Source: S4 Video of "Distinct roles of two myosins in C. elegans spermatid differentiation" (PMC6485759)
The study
The authors dissect spermatocytes from C. elegans males, film them in an improved culture medium, and ask how spermatids form, how cell contents are sorted between spermatids and the residual body (the remnant that takes discarded contents), and what part the cytoskeleton and its motors play.

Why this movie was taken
It is part of the basic description of the control strain. It starts with two connected secondary spermatocytes from a him-5 male (him-5 is used because it gives many males), followed through meiosis and differentiation. SiR-actin, a live dye for F-actin, is shown in red/orange. Three panels: transmitted light (left), SiR-actin (middle), merge (right). Spinning-disk confocal, focused on the middle of the cells, one frame every 15 s; the printed clock runs from 0 to 30 min, although the caption says 28 min. Scale bar 5 µm. No drug or other mutation is mentioned.

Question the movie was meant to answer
Where is F-actin in these cells, and does its distribution change during meiosis and differentiation?

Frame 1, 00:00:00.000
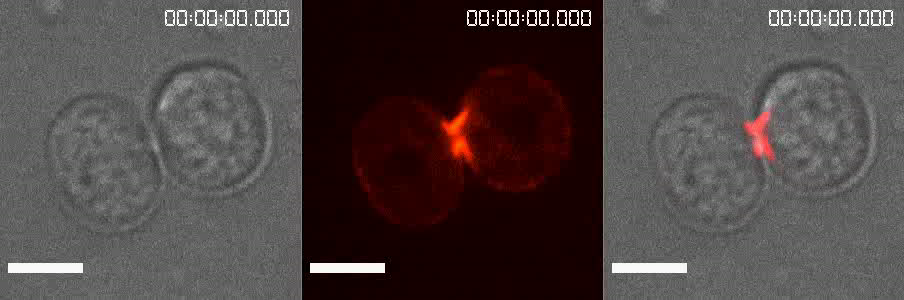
These are two sister secondary spermatocytes from a *C. elegans* male, the products of meiosis I. Each normally goes through meiosis II within minutes, and the haploid spermatids then bud away from a shared residual body. From other work, spermatids keep the chromatin, mitochondria and fibrous body-membranous organelles (FB-MOs, which carry major sperm protein, MSP), while the residual body takes ribosomes, actin and tubulin. The mature sperm crawls using MSP rather than actin, so actin must serve division and sorting and then be discarded. SiR-actin will show where F-actin sits as this happens in unperturbed cells.

At the start, F-actin is strongly polarised toward the junction between the sisters. It forms an X there, whose arms run onto the cortex of both cells, while the rest of each cortex carries only a thin, weak layer. This fits the ingressed furrow of meiosis I seen in optical section, though one plane cannot show whether a cytoplasmic bridge remains open. Both cells are still rounded, with granular cytoplasm probably packed with mitochondria and FB-MOs. The dim SiR-actin areas inside each cell probably mark the chromosome or spindle region, but neither is labelled. No second furrow or spermatid bud is visible, so meiosis II division still lies ahead.

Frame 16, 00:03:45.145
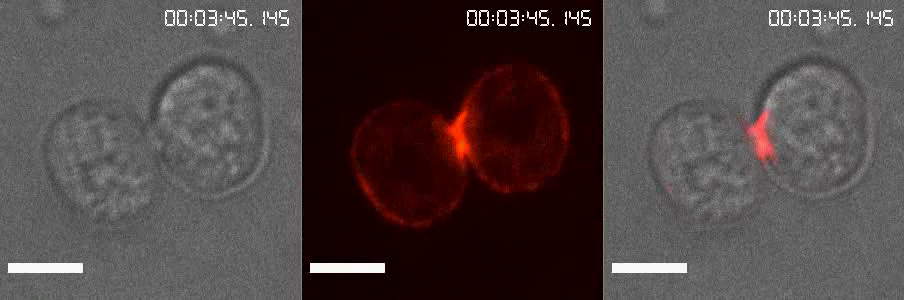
Both spermatocytes are building up cortical F-actin, while the actin at the old meiosis I junction is rearranged rather than increased. The SiR-actin rim strengthens gradually over the first three minutes and is now nearly continuous around both cells. It is strongest on the left sister's side facing away from the junction. Probably actin is polymerising or being recruited at the cortex, which could stiffen the cells ahead of meiosis II. Continued dye uptake could add to the rise, though it would not by itself explain the uneven rim.

At the junction, the two V-shaped halves of the X, about 1.2 µm apart at the start, do not move closer together. SiR-actin instead fills the gap between them, so they merge into one band, and the arms on the left sister's cortex fade. The junction's total signal stays roughly flat, so this looks like local redistribution, or a small focus shift, rather than a furrow tightening further. The junction remains the richest actin site. Neither cell shows a new furrow or a bud, so the cortex is changing before any visible meiosis II cleavage.

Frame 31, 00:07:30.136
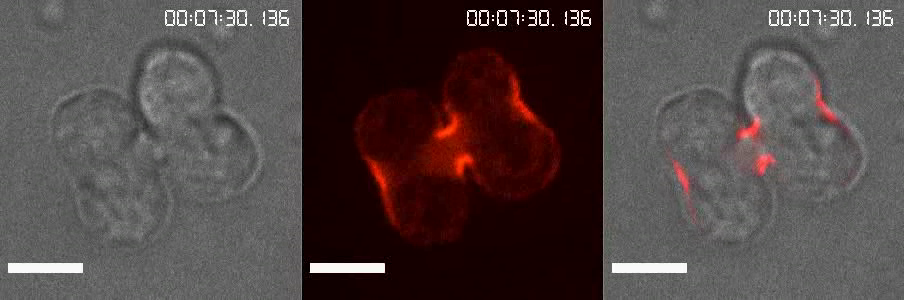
Both sisters are now dividing in meiosis II while the connection between them widens, so the pair becomes four lobes around a shared centre. F-actin first concentrates on each sister's outer side, opposite the junction. The right sister indents from about 5.75 min, and the left follows about a minute later with a shallower indentation. These bands sit at the new indentations and are probably myosin-driven furrows: in a control pair with tagged myosin II (NMY-2), the motor marks the same outer sites and the junction. The outer ends of the lobes keep only weak cortical actin.

At the junction, the actin band splits into two hooks lining the clefts between the sisters. The hooks move from about 1.6 µm apart at 5.5 min to 2.2 µm at 7.5 min, as hazy SiR-actin signal fills the space between them. This suggests the meiosis I furrow is regressing and the cytoplasms are joining. The haze may be a loose F-actin mesh or out-of-focus cortex. This centre probably becomes the residual body and the lobes spermatids, so actin is already biased toward the discarded side before separation.

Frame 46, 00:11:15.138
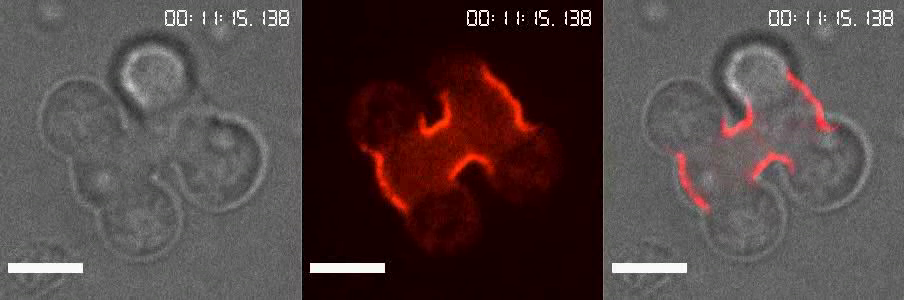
The four lobes are now budding as spermatids from one shared residual body, and F-actin is being confined to that body. The hooks lining the clefts between the sisters move further apart, from about 2.2 to 3.2 µm, and grow arms along the clefts, so the sisters' cytoplasm merges over a wider front. The meiosis II bands on the outer sides stop pinching and reverse: the shallow left one is straight by about 8.5 min and then bows outward, while the right one is deepest near 8 min and straightens only by about 11 min. The furrows therefore never cut the sisters in two, and the bands persist as residual body cortex. Other work describes such an incomplete, NMY-2-driven cytokinesis and proposes that it powers residual body expansion (PMC8021524).

By 11 min four cortical arcs end near the spermatid necks, while the spermatids' outer cortices are almost bare. Diffuse SiR-actin spreads from the old junction through the whole centre, consistent with a loose mesh, though cortex above or below the plane could contribute. No bright line crosses the necks yet, but a ring would show only at the neck edges in section. All four spermatids still appear attached.

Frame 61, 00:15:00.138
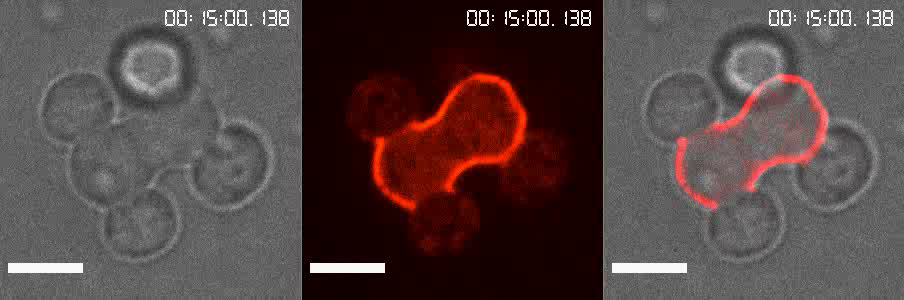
The residual body is sealing off its spermatids and closing its own F-actin cortex across the vacated necks. The half from the right sister, which also pinched first in meiosis II, leads. At the upper spermatid the free arc ends advance until they meet by about 13 min. At the right spermatid, faint actin spans the gap by 13.75 min and becomes a continuous, still thinner rim by 14.5 min, as that spermatid rounds up and shifts outward. The two necks on the left half narrow but still lack a bright rim across them, so scission there is probably incomplete. The upper spermatid lies out of focus, so tilt could exaggerate its closure.

In other work, a ring of actin and the myosin VI SPE-15 constricts the membrane between spermatid and residual body (PMC8021524). Arc ends converging at the neck edges would fit such a ring in section, although neither motor nor membrane is labelled here. The clefts flatten into a shallow waist, leaving one peanut-shaped residual body with actin-rich cortex and cytoplasm, while the spermatids keep only faint, granular signal.

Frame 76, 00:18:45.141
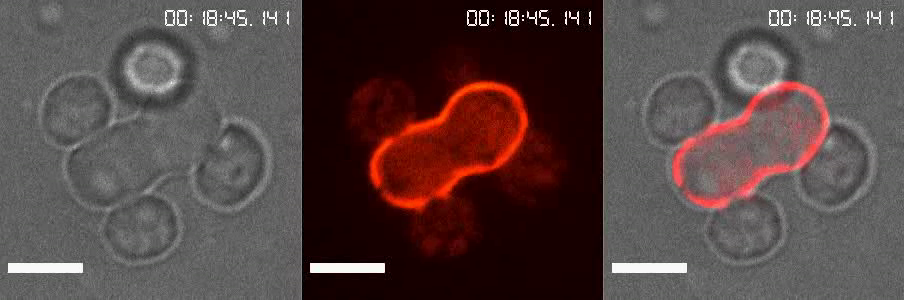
The left half of the residual body now closes its actin cortex, so F-actin spans all four spermatid sites, though only thinly at the last two. At the upper-left spermatid, the arc ends draw together from about 2 µm apart, and a thin bridge fills the remaining gap by about 17 min. The lower neck follows, with faint actin across it from about 18 min. At 18.75 min both bridges are still only about two-thirds as bright as the cortex beside them. Narrowing fits a contracting ring seen in section, while the dim filling suggests new cortex assembling across the neck. Scission may be close, but without a membrane marker a cytoplasmic connection cannot be excluded; the spermatids remain beside the body.

The residual body's cortex also thins at its left outer end, away from the necks, from about 16 min, and shows a distinct break by about 17 min. Tension or flow toward the closing sites may have thinned it, although no bleb forms there. Diffuse SiR-actin inside the body rises, and the spermatids' faint, patchy signal rises a little too, so dye uptake probably contributes.

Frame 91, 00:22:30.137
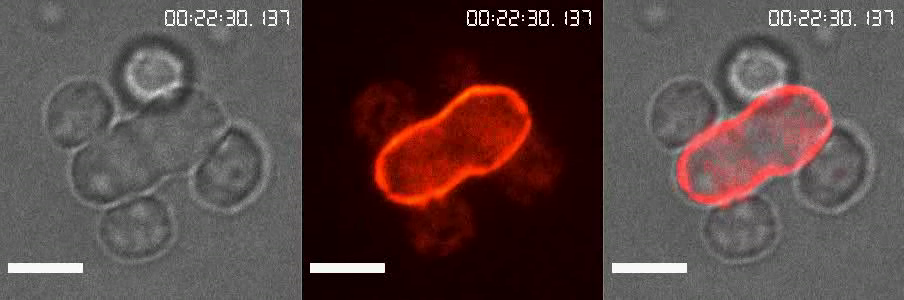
The residual body is repairing and smoothing its actin cortex, and little new is being sorted. The bridge at the upper-left neck reaches the brightness of the surrounding rim by about 20 min, and the lower one nearly does so by about 21.5 min. The lower site keeps a shallow notch and a short outward stub of F-actin, possibly the remnant of the last connection. The break at the left outer end stays about half as bright as its neighbours until about 21.5 min, then partly refills, so cortex must be assembling or flowing in there.

A second, shallower thinning shows at the opposite outer end, with a small step in the rim from about 21.75 min. The right-hand necks had sealed long before, so flow toward closing necks is a weak explanation there.

The waist keeps widening slowly, as expected if cortical tension is rounding a single merged cytoplasm. Diffuse SiR-actin inside rises by about a tenth, which could be a growing mesh or continued dye uptake.

The spermatids show faint, patchy signal and no actin-rich cortex. The right one flattens where it presses on the residual body, so adhesion may hold it there; a fine tether remains possible.

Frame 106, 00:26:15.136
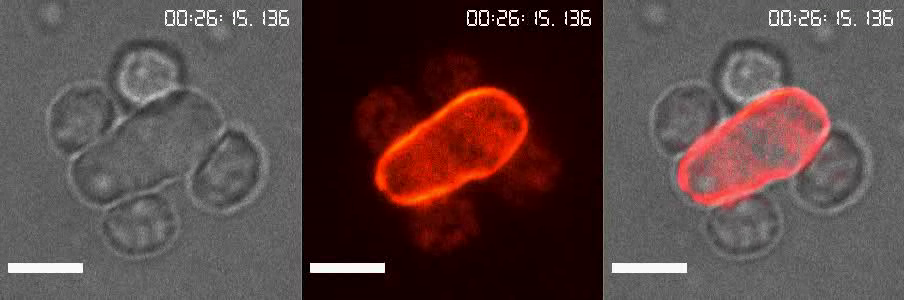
The residual body is relaxing toward a smoother capsule, losing most of the shape it inherited from two sister cells. It becomes slightly shorter while its waist widens from about 4.2 to 4.6 µm, unevenly: the side between the two upper spermatids is nearly straight by about 25.5 min, while a shallow dent persists on the opposite side. Continuous cortical tension around one merged cytoplasm would explain this; the spermatids pressed against it may hinder full rounding.

At the lower neck, the F-actin stub and its notch fade into the rim by about 24.5 min. The probable scission remnant has thus been absorbed or disassembled, strengthening the case that this site is sealed. The earlier break at the left outer end is not fully repaired: the rim there dims again near 23.5 min and still has a weak spot.

Inside, diffuse SiR-actin rises by about a quarter, and the spermatids' faint signal rises by a similar fraction, so dye uptake probably contributes. A dimmer central patch becomes clearer from about 24.5 min. Perhaps organelles or microtubules exclude actin there; neither is labelled. The spermatids stay attached or adherent, with flattened contact faces and no actin-rich cortex, so the partition of F-actin holds.

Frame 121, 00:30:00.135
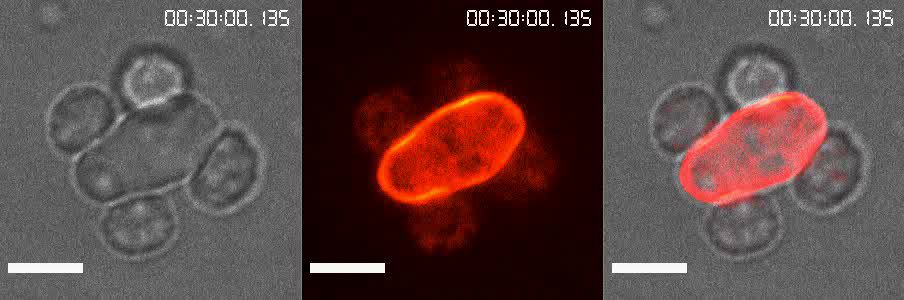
The residual body keeps rounding as a smooth but still elongated capsule, while the actin partition stays fixed. It is about 10 µm long and 4.9 µm wide at the old waist, which is still widening at the end. The dent that had persisted on the side between the lower and right spermatids becomes shallow by about 27.5 min and is almost gone by 30 min. The weak spot at the left outer end evens out by about 28.5 min, and no new break forms in the F-actin rim. This supports slow relaxation under cortical tension of one merged cytoplasm.

Inside, SiR-actin remains diffuse, but the dim central patch changes shape and ends as a few smaller patches. Mobile organelles or a remodelling mesh seem likelier than one fixed structure. A round inclusion at the left end, visible in transmitted light, sits in a dim spot and probably excludes actin.

The spermatids stay in contact with the residual body, show only faint, patchy signal and extend no pseudopods. Overall, F-actin passes from the old junction and meiosis II furrows to the residual body's cortex and cytoplasm, leaving spermatids actin-poor, as suits cells that will later crawl on MSP. Complete separation remains unproven.

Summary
Two sister spermatocytes complete meiosis II and give four spermatids plus one residual body, which takes most of the detectable F-actin. At 0 min, F-actin is concentrated at the meiosis I junction, with a thin cortical layer elsewhere. The cortex strengthens over about 5 min, most on the left sister's outer side. From about 5.75 min, actin-rich meiosis II furrows indent the outer sides, probably driven by myosin II. By 7.5 min the old junction is opening and the pair has four lobes. The furrows stall and reverse (left by about 8.5 min, right by about 11 min) and the sister cytoplasms appear to merge, so actin from both sites lines a shared centre while the lobes bud as spermatids. The residual body closes its cortex across the necks, right half first (about 13–15 min). The left half is thinly bridged at about 17–19 min and fully so by about 20–21.5 min. The body then relaxes from a peanut toward a smooth capsule, still elongated at 30 min. The spermatids stay actin-poor and in contact with it. From other work, sperm later crawl on MSP, so they can discard actin.

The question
F-actin starts at the meiosis I junction and weakly around both cortices (0 min). It moves to the meiosis II furrows and the opening junction (7.5 min), then to the residual body's cortex and, more diffusely, its cytoplasm (15 min). That pattern holds through 22.5 and 30 min, while spermatids keep only faint, patchy signal. The movie therefore answers clearly that the distribution changes, and where F-actin ends up in this plane. It answers only partly how: flow, local assembly and loss from spermatids cannot be separated. Late signal rises in both the residual body and the spermatids, so dye uptake probably contributes. One cell pair, viewed in one plane and without a membrane marker, cannot show variability or prove scission.

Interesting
1. Both the meiosis I and meiosis II furrows regress, leaving one residual body. Other work proposes that incomplete, NMY-2-driven cytokinesis powers residual body expansion (PMC8021524). In a control pair with tagged NMY-2, the two halves stayed joined by a narrow waist for longer, so the time of merging varies. Furrow actin may be reused as residual body cortex. Confidence is high for the shape change, moderate for cytoplasmic merging and low for reuse. Test: a membrane marker, a photoactivated cytoplasmic protein for mixing, and photoconvertible actin for reuse.

2. Necks close at different times, the right half several minutes before the left, although both halves appear to share cytoplasm. Closure may be controlled locally, perhaps reflecting the earlier, deeper right-side meiosis II furrow. Confidence is moderate, as one spermatid lies out of focus. Test: z-stacks of many pairs with tagged NMY-2, tagged SPE-15 (the myosin VI of the neck ring in PMC8021524) and a membrane marker.

3. The residual body's cortex thins at its left outer end from about 16 min, breaks by about 17 min, and refills unevenly from about 21.5 to 28.5 min without a bleb. A shallower thinning appears at the opposite outer end after the necks there have sealed. Flow toward closing necks could explain the first better than the second; tension at the ends could explain both. Confidence is high for the first break, moderate for the second thinning, low for the cause. Test: track cortical flow, and cut the cortex by laser with or without myosin inhibition.

